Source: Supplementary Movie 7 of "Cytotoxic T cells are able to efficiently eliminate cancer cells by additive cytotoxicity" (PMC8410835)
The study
The authors film cytotoxic T cells (CTL) meeting tumour cells, in 3D culture and in living mice, and use fluorescent reporters in the tumour cells to ask what individual contacts do to them.

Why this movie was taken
It is intravital multiphoton imaging through a skin window of an intradermal B16F10/OVA mouse melanoma, at the tumour rim, after transfer of activated OVA-specific OT1 CTL. CTL express dsRed2 (shown green). Tumour nuclei carry H2B-mCherry (red in the labelled opening view). Tumour cells also express the calcium sensor GCaMP6s (cyan or Fire colour scale, blue low to bright high); a rise is used as a proxy for perforin pores. The legend also lists blood vessels (blue) and collagen (second harmonic, red), so red and blue change meaning between views. Any circles are drawn by the authors to mark calcium events. The methods give one 3D volume every 10-15 s; field about 330 x 330 µm, scale bar 50 µm. The printed clock runs from 00:00:00 to 01:15:36 (h:min:s); views may be shown in succession and the clock may restart.

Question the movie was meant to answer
Do tumour cells at the rim show calcium changes, how often, and how do these relate to CTL contacts?

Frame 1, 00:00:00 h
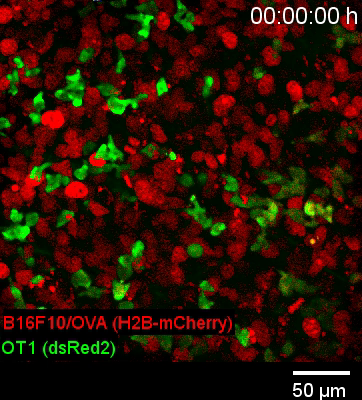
Activated OT1 CTL have infiltrated the rim of a living melanoma and lie among densely packed B16F10/OVA cells, so many potential killer-target contacts already exist. OT1 receptors recognise an ovalbumin peptide on the tumour cell's MHC class I. From other work, recognition makes the CTL form a synapse and release perforin and granzymes. Perforin pores let extracellular calcium rush in, while granzymes entering the cell can trigger apoptosis. The target can also reseal its membrane and survive, so one hit need not kill. GCaMP6s in the tumour cells should report such hits as brief calcium rises, though calcium can also rise for other reasons. The experiment asks how often this happens and whether it coincides with CTL contact.

The dsRed2-labelled CTL are unevenly spread, some single and others clustered. Many are elongated or branched, with processes reaching between tumour nuclei, a shape typical of crawling T cells; a few are rounder. Several abut H2B-mCherry nuclei, but with the tumour cell bodies unlabelled here, true contact is uncertain. Most nuclei are large and intact. Scattered small, bright chromatin pieces are probably condensed or fragmented nuclei from dying cells, of unknown cause. This view shows no calcium signal, and one time point cannot reveal migration, contact duration or killing.

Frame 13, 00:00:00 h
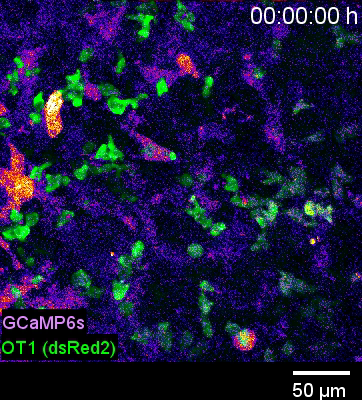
No time has passed: the OT1 CTL hold the same positions, and the view now shows GCaMP6s, the tumour cells' calcium reporter, in place of their nuclei. Most of the tumour gives a weak signal, as expected if resting cells keep cytosolic calcium low by pumping it out or into the ER, though weak reporter expression would look the same.

A few cells stand out: an elongated cell flanked by CTL, whose H2B-mCherry nucleus is also intense, a branched cell beside a CTL group, a rounded cell overlapping a CTL, and another with no CTL clearly touching it. Perforin pores could explain the signal in the cells next to CTL, but so could spontaneous calcium signalling, calcium overload in a dying cell, or simply more reporter. Many other CTL have no bright neighbour, so proximity alone does not predict a high signal. A perforin-like hit would have to appear as an abrupt rise from a cell's own baseline, probably followed by recovery.

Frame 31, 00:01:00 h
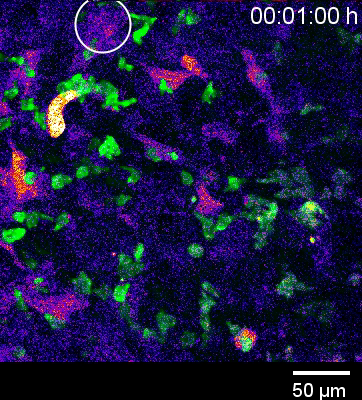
Individual tumour cells are changing their GCaMP6s signal within a minute, so at least part of the contrast probably reflects calcium dynamics rather than fixed reporter level. The clearest rise is in a cell bordering a chain of CTL mid-field: it is indistinct at 48 s and stands out whole by 60 s. Calcium entering through perforin pores and spreading through the cytosol could do this, but so could release from the cell's own stores, and slight tissue movement through the imaged depth could exaggerate it.

Contact does not give one outcome. A wedge-shaped cell with a CTL at its lower edge brightens, whereas the branched cell fades, mostly by 24 s and before a CTL comes to overlap it, and a triangular cell with a small, compact dsRed2 body at its tip also dims, perhaps as pumps clear calcium. The intense elongated cell rises further and bends toward the CTL cluster. The circled cell is only faintly above its surroundings and was already so at the start, so no clear spike is evident there yet.

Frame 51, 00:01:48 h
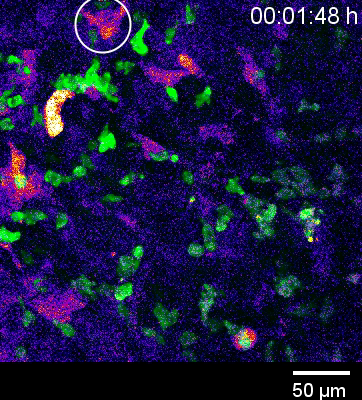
The circled tumour cell now gives the abrupt rise from baseline expected of a perforin hit. GCaMP6s is only slightly up at 1:12, climbs sharply by 1:24, fills the cell body and its arms by 1:36 and remains high at 1:48. Calcium has therefore flooded the whole cytosol within about half a minute. Faint dsRed2-labelled CTL lie along the cell's margin, so pore entry is plausible, but the contact was not seen to start just before the rise, and release from internal stores could look similar.

The mid-field cell that stood out at 1:00 is indistinct again by 1:12, although its CTL neighbours remain nearby. That suggests a very short pulse, cleared by pumps or a resealed membrane, though a slight shift in depth could also hide it. The intense elongated cell stays near maximal, more like sustained overload or high reporter expression than a discrete hit. Elsewhere, CTL keep changing shape against tumour cells without comparable spikes, so contact alone still does not predict calcium entry.

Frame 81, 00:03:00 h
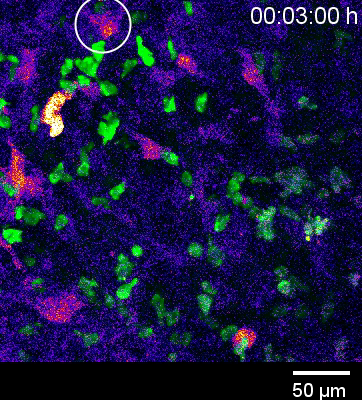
The circled tumour cell is recovering from its calcium rise. GCaMP6s dims within 12 s of 1:48 and its arms fade towards background, but the cell centre is still raised at 3:00. Decay over a minute or so, much slower than the rise, fits influx stopping, perhaps by membrane repair, while pumps clear calcium; a store-release transient could decay similarly. The cell shows no rounding or blebbing, though its survival cannot be judged yet.

The CTL cluster below it loosens into separate cells, and one CTL reaches the circled area only during this decay, so it is unlikely to have triggered the rise. To the right, another tumour cell also fades as its adjoining CTL draws away, but tissue drift could contribute.

The intense elongated cell kinks and narrows at its waist while staying near maximal. Such reshaping could be active contraction or passive deformation; steady signal still favours high reporter expression or sustained calcium over a discrete hit. CTL also shift over the branched and rounded cells without a clear new spike.

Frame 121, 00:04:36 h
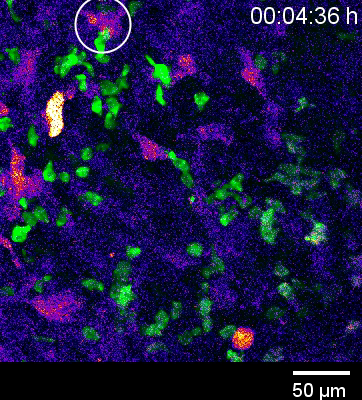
The circled tumour cell's calcium falls further and then probably begins to rise again. GCaMP6s is near background at 3:48 to 4:00, then at 4:36 two patches are raised, one of them beside a CTL that has pushed in from below. A second hit from this CTL is possible, but the rise is weak and seen at one time point, so a store release or a shift in depth could explain it. The first recovery was nearly complete, which fits resealing and calcium clearance.

Elsewhere, CTL contact continues without spikes. CTL stay strung from the tip of the triangular cell, whose signal holds steady, and an elongated CTL crawls roughly 10 µm per minute towards a moderately bright cell without raising its calcium. Conversely, a cell right of mid-field brightens slowly with no CTL clearly touching it.

The intense elongated cell straightens again, so its waist was reversible, not progressive collapse. The rounded cell, now uncovered by a departing CTL, is a smooth, bright sphere, perhaps mitotic or dying.

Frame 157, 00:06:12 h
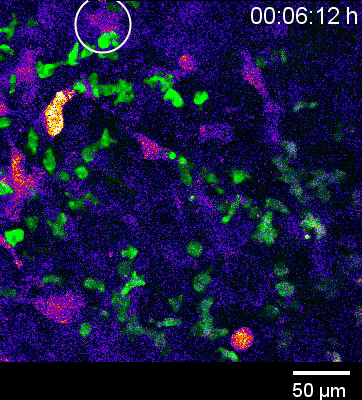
The circled tumour cell does fire a second calcium pulse, settling the earlier doubt. Its GCaMP6s signal spreads from the two patches to more of the body at 4:48, falls by 5:00 and is low by 5:24 to 5:36, with a modest residual at 6:12. This pulse is briefer than the first, about 25 s at half height, consistent with a smaller influx or faster clearance. The CTL pressed against its lower margin arrived before the rise, making perforin delivery plausible, but it stays and rounds up there without another clear spike. Sustained contact therefore does not mean continuous calcium entry; repeated store release also remains possible.

The branched cell also fires, but only in its lower-left arm and neighbouring base: they brighten at 5:36, peak at 5:48 and fade by 6:00, with a CTL near that side. Such restriction could mean local entry, or a separate cell beneath.

The intense elongated cell flickers rather than dimming steadily: low at 5:00, high at 5:12, low again at 5:36 to 6:00 and brighter at 6:12, while the same CTL chain touches its upper end. Its signal is thus not fixed, and its timing does not follow that contact. The triangular cell and the bright, intact sphere show no new hit or visible death.

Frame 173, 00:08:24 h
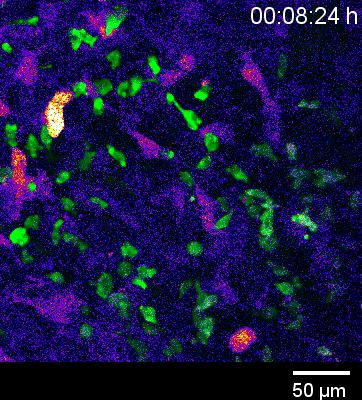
Calcium keeps fluctuating in a few tumour cells, with varied timing relative to CTL contact. The intense elongated cell dims from 6:24 through 7:36 although a CTL stays at its upper end, then is near maximal at 8:24 as another CTL abuts its lower tip. This weakens my earlier link to its upper contact; the new contact could deliver perforin, but intrinsic calcium cycling fits as well.

The formerly circled cell is quiet at 7:36. By 8:24 its CTL has elongated over it, and GCaMP6s is raised beside that CTL, possibly a local third influx, though seen at one time point. A spindle-shaped cell right of mid-field brightens weakly at 6:24, fades, then rises again at 8:24 alongside a CTL, suggesting repeated small pulses.

The triangular cell still keeps its CTL without a spike, while another CTL crawls away trailing a thin tail, probably its uropod. The bright sphere becomes oval without fragmenting; division is possible, but no furrow is visible.

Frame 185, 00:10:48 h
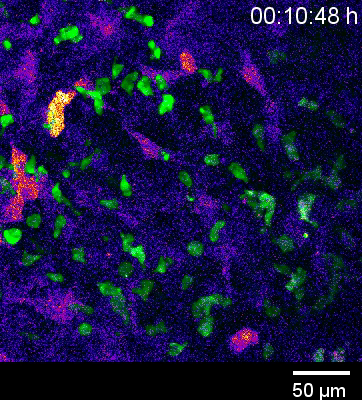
The branched tumour cell now has a calcium surge. GCaMP6s is raised mostly in its upper process until 10:24, then fills the body and side arms at 10:48, within 24 s. CTL lie against it, so perforin entry is plausible, but CTL were nearby long before. Delayed granule release would fit that lag, as would calcium released from internal stores.

Other cells show different kinetics. A rounded cell near the CTL chain rises by 8:48 and stays high, with no CTL clearly touching it at onset, so sustained internal signalling or cell stress is as likely as a brief pore. The tumour cell under an elongated CTL at 8:24 dims from 9:36 as that CTL moves off. The intense elongated cell rises and falls despite a persistent CTL at its lower tip, favouring intrinsic cycling, and the triangular cell again shows no spike under contact.

I called one CTL's thin process a trailing uropod; instead the cell body flows into that end at roughly 10 µm per minute and becomes compact beside the chain, so the process led or the CTL reversed polarity.

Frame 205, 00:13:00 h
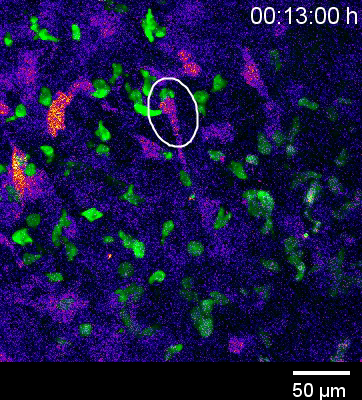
A previously indistinct tumour cell, now circled, fires a calcium pulse that starts at its CTL-contacted end, the strongest spatial hint of a perforin hit so far. No signal stands out there at 12:24. By 12:36 GCaMP6s rises in the cell body between two CTL, and by 12:48 it fills a process extending roughly 60 µm. By 13:00 the body dims slightly while the process stays raised. Local pore entry, perhaps amplified by store release along the process, would explain this order. One CTL had overlain the site since 10:48 and the other was in place by 12:24, so any hit was delayed after contact.

The branched cell's surge is short-lived in its body and lower arm, while its upper process stays high. The intense elongated cell dims as a CTL arrives beside it, again favouring intrinsic fluctuation. The rounded cell near the CTL chain resolves into two bright lobes, possibly fragmentation or division. The bright oval cell shrinks and dims; death or drift in depth could explain that.

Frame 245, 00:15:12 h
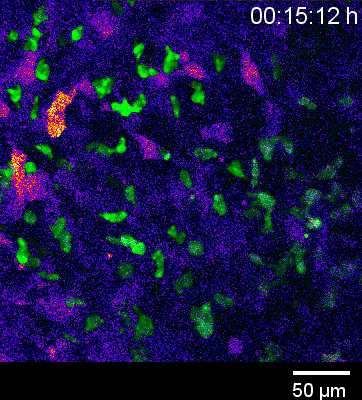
The circled tumour cell clears its calcium rapidly. GCaMP6s is already falling through body and process by 13:12, is faint at 13:24 and is near background by 13:48, so the whole pulse lasts about a minute. Pumps and rapid membrane resealing could restore the baseline this fast, as could the end of store release. One CTL stays curled over the contacted end as calcium falls while the other withdraws from it, and no second pulse appears. Persistent contact thus again fails to sustain calcium entry. The cell is too dim to judge survival.

The intense elongated cell flickers quickly, high at 13:24, 13:48 to 14:00 and 14:36 to 14:48, lower at 13:36 and 14:24, while a CTL remains at its upper tip. Swings every half-minute or so under an unchanged contact favour intrinsic cycling, though repeated hits remain possible.

Another CTL crawls down to the two-lobed cell without triggering a clear spike. Its lower lobe elongates and no new fragments appear, weakening the fragmentation reading. The triangular cell still keeps its CTL without firing.

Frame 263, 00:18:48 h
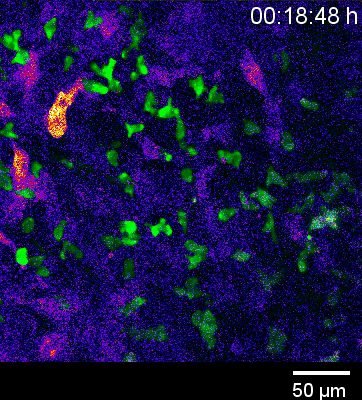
The intense elongated tumour cell fires a sharp spike on top of its already high signal at 16:00. GCaMP6s approaches saturation through the whole body in that one volume, having been much lower at 15:36, and has fallen by 16:24. Other bright cells do not change with it, so the spike belongs to the cell and is not a shift in depth. CTL lie only at its thin upper process. From other work, B16 tumour cells in mouse liver fire spontaneous influxes shorter than 30 s even without CTL, while contact adds longer ones (PMC7681101), so this spike could be intrinsic. It then stays fairly high as CTL crowd that process. A dark patch in its body by 18:24 may be its nucleus or a vacuole.

No quiet cell fires a clear pulse, although CTL keep touching targets, so calcium entry remains rare relative to contact. The triangular cell dims from 17:36 while the same CTL stays on its tip, from clearance or drift out of depth.

The two-lobed cell fades: its upper lobe dims in place while the lower one flattens into an arch of weak signal that mostly follows the neighbouring wedge-shaped cell. Daughters spreading after division, death or depth drift could all explain that. CTL beside it move on, so they keep searching. At the right, signal overlapping a CTL group shifts with it and may come from the CTL or debris.

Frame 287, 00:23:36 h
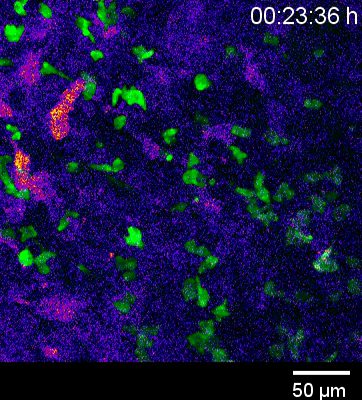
The tumour cell that pulsed at 12:36 fires again, this time with no CTL visibly touching it. Its body and the start of its process are at background at 22:00, raised at 22:24 and back at background at 22:48, so the pulse lasted under 48 s; the nearest CTL lie roughly 10 µm away. A CTL above or below the imaged depth cannot be excluded, but store release or spontaneous influx fits better than a perforin hit, and that makes contact at its first pulse weaker evidence too.

The intense elongated cell goes through a slower swing. Its GCaMP6s climbs to a peak near 20:24, stays fairly high until 22:48, with the neck brightest at 22:24, then falls clearly by 23:36. CTL gather at its upper tip from 21:12 to 22:48, yet the body is already past its peak as contact is densest. Intrinsic cycling remains the best fit, although repeated sublethal hits cannot be excluded. It keeps its shape without blebbing. One of these CTL moves off but leaves a thin process at the tip, probably a trailing uropod.

The branched cell's upper process stays high while CTL crawl along it. The triangular cell keeps a faint signal with its CTL still attached, so its earlier dimming was not progressive. On the right, the signal overlapping a CTL group travels about 35 µm with it, so carried debris, autofluorescence or channel overlap fit better than a tumour cell beneath.

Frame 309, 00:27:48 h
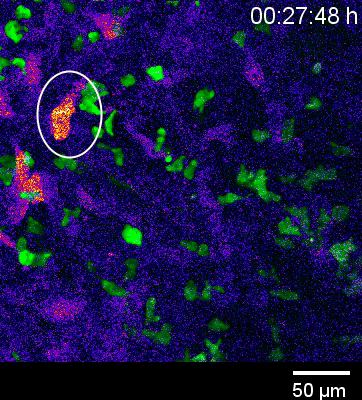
The first cell to be circled in the film pulses again, twice. Its GCaMP6s jumps through the body at 25:12, just as a CTL reaches its lower tip, and is back down by 25:36; at 27:36 its lower body rises again with two CTL against it and is still up at 27:48. Repeated sublethal hits on a cell that recovered earlier are plausible. Yet the first of these lasts under 48 s, and a spontaneous influx or store release could look the same; CTL also crossed this cell between the pulses without a rise.

The intense elongated cell completes another calcium swing, and its timing argues against the arriving CTL as the trigger. GCaMP6s is low at 24:24 to 24:48, when a dark, probably nuclear area shows in the body, and high by 25:36. The CTL clump crawling toward it is still separate then and joins the resident CTL at its upper process only at 26:24 to 27:12. The authors now circle this cell, yet by 27:48 it shows no new spike.

The branched cell surges too: its lower body is moderate at 27:12 and intense at 27:36 and 27:48. A CTL has lain along that margin since at least 26:24, so contact came first and perforin entry is plausible, but its earlier surge without visible collapse leaves repeated sublethal hits or store release both possible.

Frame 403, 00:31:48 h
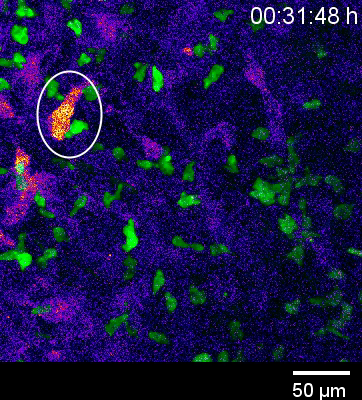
The circled tumour cell now fires a sharp calcium pulse on top of its already high signal, and here the order of events fits a CTL hit better than its earlier swings did. The CTL clump slides along the thin upper process and covers the neck by 28:36, while GCaMP6s is slightly down. By 29:12 a CTL reaches across the neck and the signal is rising; at 29:48 body and process are near saturation, and by 30:24 the signal has dropped sharply. Perforin pores followed by resealing could explain this, but the cell's intrinsic cycling still could too. One CTL then crosses to the far side of the neck while another presses on the lower body. The signal is up again by 31:48, perhaps a weaker second influx, and the cell keeps its shape, so any hit was sublethal so far.

The branched cell's lower-body surge is over by 28:36, while its upper part stays high under CTL. A tiny bright spot, possibly a cell fragment, appears by 29:48, before CTL gather beside it.

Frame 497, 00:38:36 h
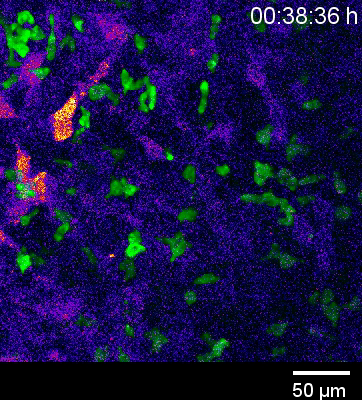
The circled tumour cell spikes a second time, and survives. GCaMP6s, already rising at 31:48, is near saturation through the body at 32:00 and back to its usual high level by 32:12, with a CTL pressed on the lower body from before the rise. That is compatible with a second perforin hit, but a spike of roughly 12 s is also as short as the spontaneous influxes reported in B16 tumours without CTL (PMC7681101). The CTL separates by 33:00 to 33:36, yet calcium stays high and flickers, so continuous contact there is not needed. The CTL at the neck later moves outward as signal becomes visible along a longer, thinner process at 38:36; calcium spreading into an existing process, process extension, or a depth shift could all explain that. The cell shows no blebbing or fragmentation, so any hit remains sublethal so far.

The branched cell fires in separate parts. Its lower-left arm brightens alone at 36:36 to 37:00, and its side arm is moderate at 38:12 and intense at 38:36. CTL had been lodged between the arms for over two minutes before that second surge, so a delayed hit is plausible. CTL also gather densely near a moderately bright upper-left cell without a clear spike, and the triangular cell keeps a compact CTL at its tip without firing.

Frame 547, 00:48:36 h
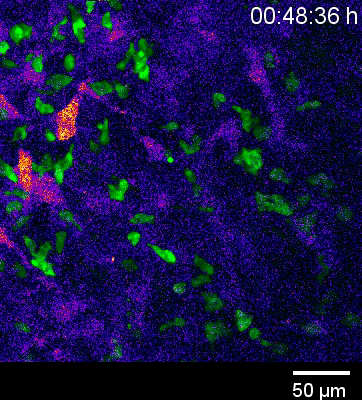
The intense elongated tumour cell spikes just after a CTL has lain over it. A CTL presses into its waist from 43:24 and covers part of the body until 45:00 while GCaMP6s stays at a moderate level. At 45:24 the whole body is much brighter, and by 45:48 most of the rise has gone. Contact before a brief, whole-cell rise fits a delayed perforin hit, though the CTL had been there for over a minute and this cell also spikes without such close contact, so intrinsic firing is still possible. Neighbouring cells did not brighten with it. The waist narrows under the CTL and then regains its outline, suggesting reversible deformation. The upper process fades along the earlier path and hooks toward another CTL group, probably by retraction and redirection, so ten more minutes of contacts have not killed the cell.

The branched cell's side arm was in a short calcium surge: intense at 38:36 to 39:00 and moderate from 39:24, while CTL remain lodged between the arms, so again contact does not sustain calcium. The upper process meanwhile stays high throughout. This lasting difference makes me doubt that they are one cell; two overlapping neighbours would explain it, and my "branched cell" may be a pair.

The dense upper-left CTL cluster disperses without a visible spike in its neighbour. The triangular cell's CTL stays small, round and immobile, perhaps a dying CTL or remnant, which would weaken its use as evidence for failed killing.

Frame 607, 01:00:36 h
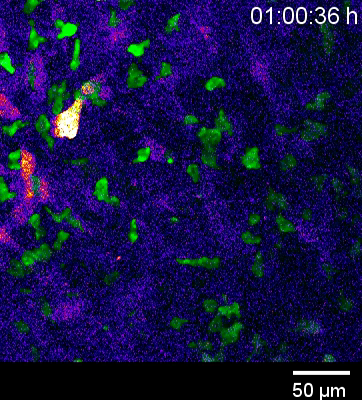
The intense elongated tumour cell fires a train of short calcium spikes separated by troughs. GCaMP6s is low at 50:36, jumps through the body at 51:24 and fades by 52:12; it falls again by 54:12, spikes at 54:36, and reaches its lowest level so far at 56:12. It then recovers by 56:36 and reaches near saturation at 58:36, is moderate by 59:24, and near saturation again at 1:00:36. Other bright cells do not change in step, so the spikes belong to this cell rather than to tissue movement. CTL are at the upper process or on the body before most of them, and one holds the neck from 56:36 onward. Repeated sublethal hits are therefore plausible, but the spikes are brief and recur whether CTL touch the neck, the flank or only the process tip, so intrinsic firing remains equally possible. Clearance after each spike shows that its pumps still work. By 1:00:36 CTL surround a bright bulb at the neck and the body is broader and pear-shaped; that could be contraction or early injury, but nothing has fragmented.

The lower cell of the suspected pair is low at 56:12, surges at 56:36 with a CTL beside it and is lower again by 57:00, while the upper stays high, supporting two separate cells. Another CTL reaches the triangular cell's far side without a spike. CTL near the lower edge form a ring around a GCaMP6s-dark centre, whose identity is unknown.

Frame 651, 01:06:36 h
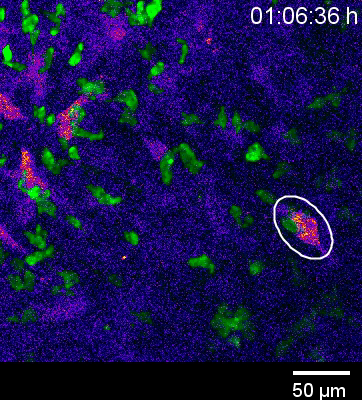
A previously quiet tumour cell, now circled, fires an abrupt calcium pulse with a CTL already against its flank. Its GCaMP6s is at background through 1:06:12, raised through the body by 1:06:24 and higher at 1:06:36, so calcium floods the cell in less than half a minute, and the CTL is in place before the rise. That order and speed fit perforin-pore influx, perhaps boosted by store release. However, a CTL had stood at this site since at least 1:03:00, so any hit was delayed, and recovery is not yet seen.

The intense elongated cell drops from near saturation to a low level by 1:01:48, then spikes again at 1:02:12, most strongly toward the neck, and fades by 1:03:00. After lesser rises it declines by 1:06:36 as CTL cover its neck and press on its lower flank, so the densest contact coincides with falling calcium. Because it keeps clearing its spikes and regains its neck and outline, early injury, which I raised at 1:00:36, now looks unlikely.

The upper cell of the pair stays high as CTL gather at its lower end. The ring of CTL closes into a compact cluster, with no calcium signal visible in its centre.

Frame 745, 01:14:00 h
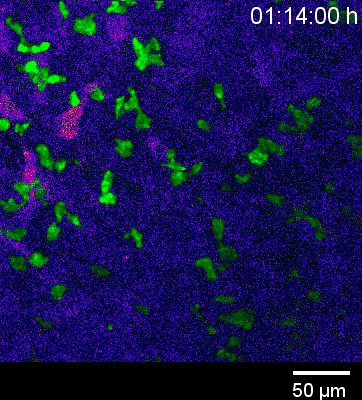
The circled tumour cell clears its calcium and completes a discrete pulse. GCaMP6s peaks at 1:06:48 to 1:07:00, has halved by about 1:07:45 and is near background by 1:09:00, so it stays above half height for about 80 s, while the CTL stays on its flank throughout. In B16 tumours elsewhere, influxes over 30 s go with CTL contact and shorter ones occur without CTL (PMC7681101), so this is among the more hit-like pulses here. Perforin entry ended by membrane resealing fits, as does a long store-release transient; the cell is then too dim to judge survival.

The intense elongated cell is low under several CTL at 1:07:12 to 1:07:24, rises by 1:07:48 and drops at 1:08:00, a spike of only about 12 to 24 s and weaker than its earlier ones. Direct contact makes a hit possible, though overlying CTL may have masked its earlier signal. It rises again at 1:08:36 to 1:08:48, and less strongly around 1:11:12, while a CTL holds its lower tip. By 1:14:00 that CTL has left and the cell keeps its outline, so any hit was sublethal so far.

By 1:14:00 this cell, the pair's upper cell and the left-edge cell are all dimmer, as is a small bright particle, so a depth shift or bleaching may contribute. The compact CTL cluster loosens without a visible calcium response.

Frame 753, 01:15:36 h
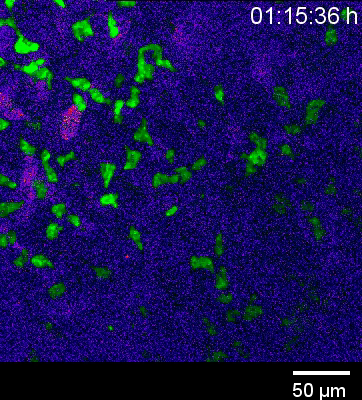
The intense elongated tumour cell goes through one more calcium rise and fall, showing that it can still raise and clear calcium at the end of the film. Its GCaMP6s climbs by 1:14:48, most strongly at the end touching a CTL, and by 1:15:12 to 1:15:36 is below its 1:14:00 level although a CTL still sits there. The polarised rise fits local perforin entry followed by repair and pumping, but this CTL was already in contact and the cell has cycled before, so intrinsic signalling remains possible. The pair's upper cell keeps fading and does not rise in step, so the rise itself is not a general depth shift.

This peak is much lower than the cell's spikes a quarter of an hour earlier, and other reporter cells are fading together. Bleaching, loss of depth or clarity probably sets that slow decline, so low signal here need not mean low calcium or death. The elongated cell keeps its body outline, while CTL cover or replace its thin neck. Other CTL stretch and crawl on without clear new spikes. Over the film, discrete pulses stay rare relative to contacts, and this repeatedly contacted cell shows no visible death by 1:15:36; its later fate is unknown.

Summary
OT1 CTL crawl through the melanoma rim and make many brief contacts with tumour cells. From other work, recognition triggers perforin release; pores admit calcium, and targets can reseal and survive. A few tumour cells showed abrupt GCaMP6s pulses. One circled cell rose at 1:24-1:48, recovered, pulsed again at 4:36-4:48, and twice more, uncircled, at 25:12 and 27:36. A second fired at 12:36 in its CTL-contacted body and along its process, cleared by 13:48, and fired again at 22:24 with no CTL visibly touching it. An elongated, already bright cell spiked near 29:48 as CTL reached its neck, and repeatedly at other times. Another quiet cell fired at 1:06:24 beside a CTL and recovered by 1:09:00. The circled pulses lasted about 25 to 80 s at half height, consistent with influx followed by repair and pumping. The elongated cell kept its outline at 1:15:36 despite many contacts. Most other contacts produced no visible pulse. Several tumour cells dimmed late, which could reflect death, bleaching or a depth shift.

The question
The movie answers partly. Rim tumour cells clearly do show calcium changes: five discrete pulses in four circled cells (1:24, 4:36, 12:36, 29:48, 1:06:24), plus uncircled ones at 1:00, 22:24, 25:12 and 27:36, surges in the suspected pair (5:36, 10:48, 27:36, 38:36, 56:36) and many short spikes of the elongated cell. This is a minimum, because much of the film was sampled only every 24 s. CTL lay beside the cell in most pulses, and contact preceded the rise at 4:36, 12:36 and 1:06:24. Yet most contacts were silent, persistent contact did not sustain calcium, and one pulse had no visible contact. In mouse liver, B16 cells fire spontaneous influxes under 30 s without CTL, and CTL contact adds longer ones (PMC7681101), so the longer pulses are the better candidates for hits. The movie therefore shows association, not that perforin caused the rises. Nor does it show how many hits kill.

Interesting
The elongated tumour cell fires repeated spikes, mostly of one or two volumes (16:00, 30:00, 32:00, 45:24, 51:24, 54:36, 58:36, 1:00:36, 1:02:12, 1:07:48), over slower swings, while its neighbours do not change in step. Some follow close contact (32:00, 45:24), others occur with CTL only at its process (16:00). This could be intrinsic firing or serial sublethal hits. I favour a mainly intrinsic source, with low to moderate confidence. Imaging tumours without CTL, or with perforin-deficient or antigen-mismatched CTL, would test it.

The pulse at 12:36-12:48 is brightest first in the contacted body and then fills a long process, suggesting local entry amplified by store release. Confidence is low, because the same cell fired again at 22:24 without visible contact. Faster imaging with a membrane-impermeant dye would reveal pores; blocking store release should shorten the spread.

A small, compact dsRed2 body stays at the triangular cell's tip through most of the film (4:36, 15:12, 38:36) while CTL crawl past, without triggering a clear spike. It is smaller than a typical CTL, about 5 to 6 µm across, so a dying remnant is somewhat more likely than a stable non-lytic contact or an exhausted CTL. A viability dye and a calcium or granule reporter in the CTL would separate them.

